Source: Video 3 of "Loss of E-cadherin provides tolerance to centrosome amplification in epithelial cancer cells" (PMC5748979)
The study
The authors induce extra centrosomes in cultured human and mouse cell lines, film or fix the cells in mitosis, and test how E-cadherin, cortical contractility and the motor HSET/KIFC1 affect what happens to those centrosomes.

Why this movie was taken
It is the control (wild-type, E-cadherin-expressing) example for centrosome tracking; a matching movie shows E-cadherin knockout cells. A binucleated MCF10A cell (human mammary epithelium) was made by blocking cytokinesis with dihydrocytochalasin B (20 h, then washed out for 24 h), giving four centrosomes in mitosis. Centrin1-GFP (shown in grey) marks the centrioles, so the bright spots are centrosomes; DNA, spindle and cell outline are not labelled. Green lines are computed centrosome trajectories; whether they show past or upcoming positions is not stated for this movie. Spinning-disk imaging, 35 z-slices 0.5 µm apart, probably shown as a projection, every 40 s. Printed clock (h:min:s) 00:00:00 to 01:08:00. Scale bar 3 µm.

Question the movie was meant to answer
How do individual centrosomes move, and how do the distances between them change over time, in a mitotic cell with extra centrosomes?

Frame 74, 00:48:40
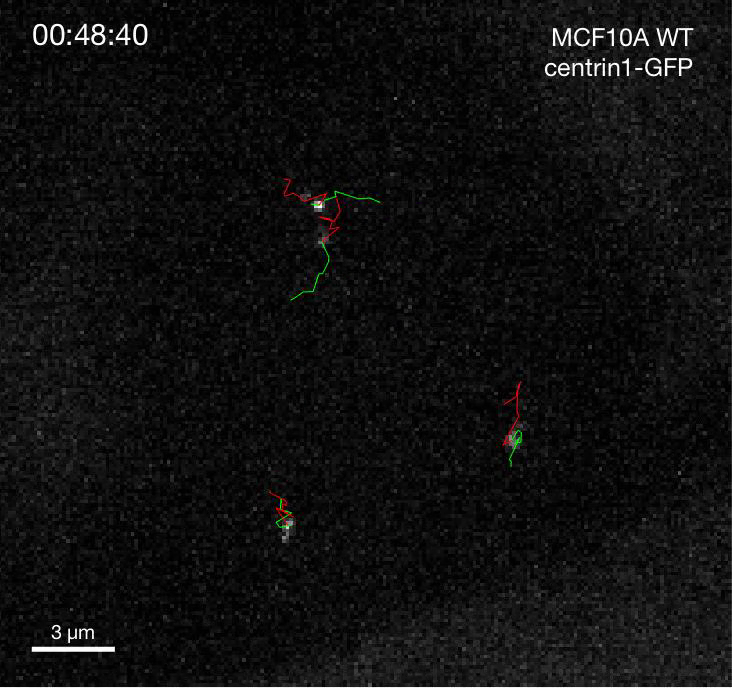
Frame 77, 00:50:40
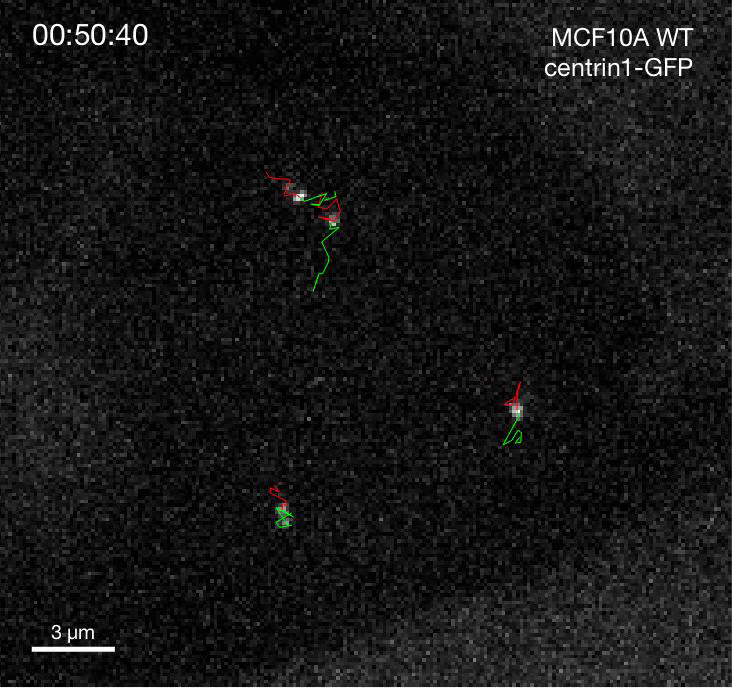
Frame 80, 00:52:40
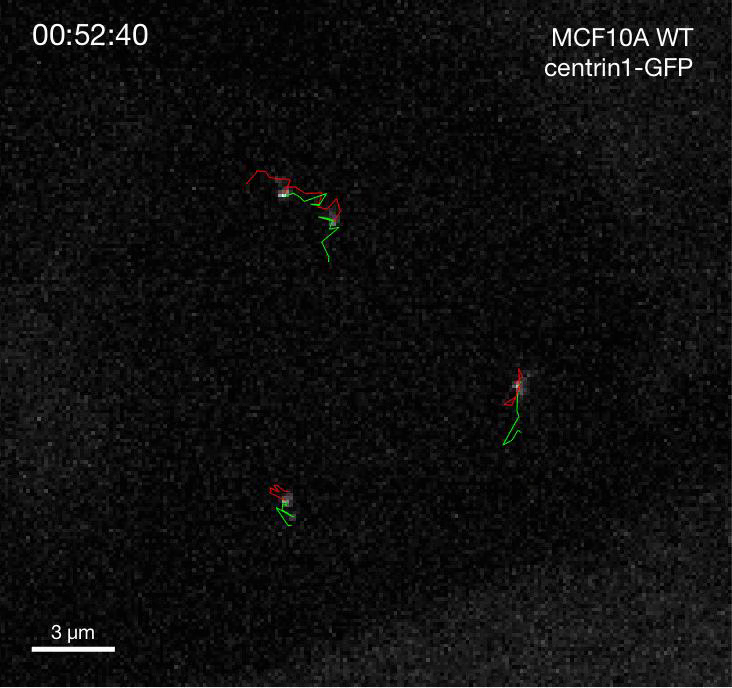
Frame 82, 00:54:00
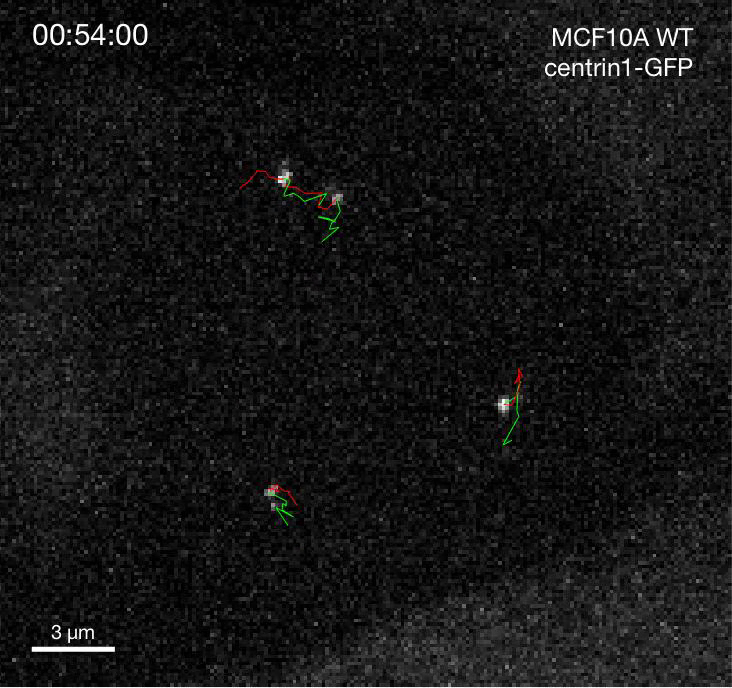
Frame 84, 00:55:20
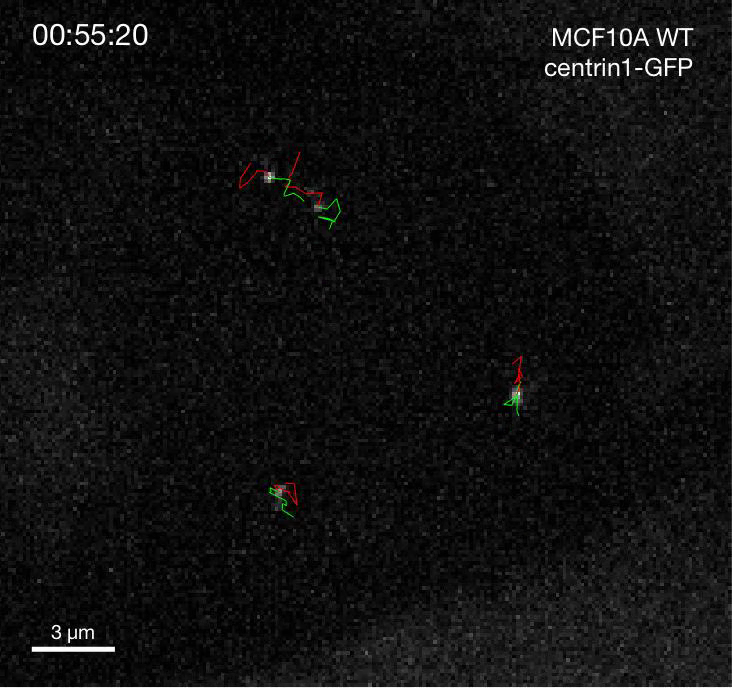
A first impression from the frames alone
The pair turns from in line with the other poles to side by side, about 100° net. Seen: at 48:40 one member lies almost directly inward of the other, so their axis points roughly at the midpoint of the two single centrosomes (within about 10°). By 52:00 the axis has swung by roughly 50-55°. By 01:08:00 it lies about 70-80° from the line to the singles, with both members at similar distances from the interior. Back-and-forth rocking rides on this net turn. The notes record rocking and a swing of nearly 40°, but not this larger net reorientation. Angles are my estimates from the projected frames. Inference: random pivoting of a tether need not end side by side. Spindle microtubules loading both centrosomes could turn the pair until each faces the chromosomes, so the turn might mark conversion of two centrosomes into one working broad pole.

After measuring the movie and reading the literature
A centrosome pair swings round after joining
In this one cell, the line between two joined centrosomes swings by about 80-100 degrees until they sit side by side, but the swing is within what random rocking could give, and none of the three other joined pairs in the paper's movies makes the same turn before chromosomes separate.

Tests that would decide the cause could not be run: the movie has no DNA, tubulin or depth, and it stops before anaphase. The one available comparison, Video 1, went against the functional reading.

When a cell carries four centrosomes, it can still divide in two if they gather in pairs. The first reader noticed that the lasting upper pair in this control cell starts with one member directly inward of the other and ends side by side, and suggested that this makes one working pole.

The turn is real in this one pair. I read both spots frame by frame and compared them with the authors' track junctions. The axis swings 99° in the image and 83° relative to the two singles, with 5-9° error per frame and a 21-25° reversal. It settles at 73 ± 2° over the last six frames. The singles' own axis turns only about 8°, so in-plane rotation of the whole figure is too small. Tilt in depth is not excluded.

The meaning is weaker. Frame 74 is not a resting state: the axis had been turning in the same sense since frame 62 as the inner centrosome came from the interior. That arrival does not explain everything. In frames 74-86 the inner centrosome's outward travel pauses while the pair widens sideways; it moves out to its partner's level only in frames 86-92. Randomly flipping the signs of the angular steps gives as large a net turn 9% of the time from frame 74, and 33-41% from frames 77-79.

In Video 1, with DNA labelled, one of the two pairs does the opposite. The lower pair is side by side while joining (69-80° at frames 34 and 44), nearly in line at 8-24° in frames 50-60, and 25-38° up to anaphase onset, yet chromosomes separate into two sets. It becomes side by side again only during anaphase. The other pair stays at 76-89°. The knockout pair in Video 4 moves from 87° to 55° and back to 75°. So 0 of 3 other pairs repeat the pre-anaphase turn. On the other side, 3 of 4 pairs are at least 75° at the last frame or anaphase onset, which leaves room for a weak preference. Videos 2, 5 and 6 show no lasting pair in sampled frames.

The source paper follows distance and speed of joining and angles between poles; I found no measurement of a joined pair's axis in the passages and figures opened, nor in the searches. The Fig. S6 image was not seen. I conclude that this is an accurate description of joining plus rocking in one cell, with cause untested.

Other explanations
1. Spindle loading levels the pair against the chromosomes (first reader; about 15%). For: quiet late plateau; 3 of 4 pairs seen are at least 75° at the last frame or at anaphase onset; Video 4's pair swings from 87° to 55° and back to 75°; Video 1's lower pair becomes side by side during anaphase. Against: that same pair turned the other way before anaphase and still served as a pole. Chance also favours wide angles: a random 3D axis exceeds 70° in 34% of cases, or 22% if random in the image plane (calculation). The tests it needs (labelled kinetochore fibres, HSET inhibition, 3D axes in many cells) could not be run.

2. Pure random pivoting (about 15%). For: the sign-flip result; the reversal; an earlier partnership of B with the left single (frames 42-47) swung from 59° to 147° and came apart. Against: one overall sense from frame 62; quiet last frames.

3. Projection or whole-cell rotation (about 10%). The singles' axis turned only about 8° between frames 74 and 103, so in-plane rotation is too small. Tilt in depth is not excluded, especially at the projected separation of 1.2-1.4 µm in frames 74-78.

4. Tracking or identity swap: unlikely. Two distinct spots are visible through frames 74-103.

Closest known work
PMC5748979 (source, opened in passages): nearest. Same experiment; reports distance and speed of joining, not orientation of the joined pair. What is left as new is only a description of one pair's axis over time, plus the contrary pair in Video 1.
PMC11287020 (opened, keyword passages): clustering after genome doubling; the passage returned measures 3D distances between centrosomes, not axis.
PMC2719800 (opened, keyword passages): poles coalesce before anaphase and several centrosomes share a pole; the passages returned describe no turn of the pair.
PMC4802056, PMC3509025, PMC5474744, PMC4536468, PMC6422193: not opened, titles and abstract openings only; related to clustering or spindle geometry.
Seven searches found no measurement of a clustered pair's axis; this is a limited search of open-access titles and abstracts.

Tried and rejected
A masked automatic tracker was rejected for the pair: biased by coloured lines, jumping to the dim second centriole. Plain grey-channel peaks lost spots under the lines. Principal-axis fitting of Video 1's plate flips by 90° in anaphase, so the pole-to-pole line was used. Whole-figure rotation was too small. Frame 74 as a stable in-line state was rejected, and so was my own first wording that B moved outward continuously, because its distance pauses in frames 74-86.

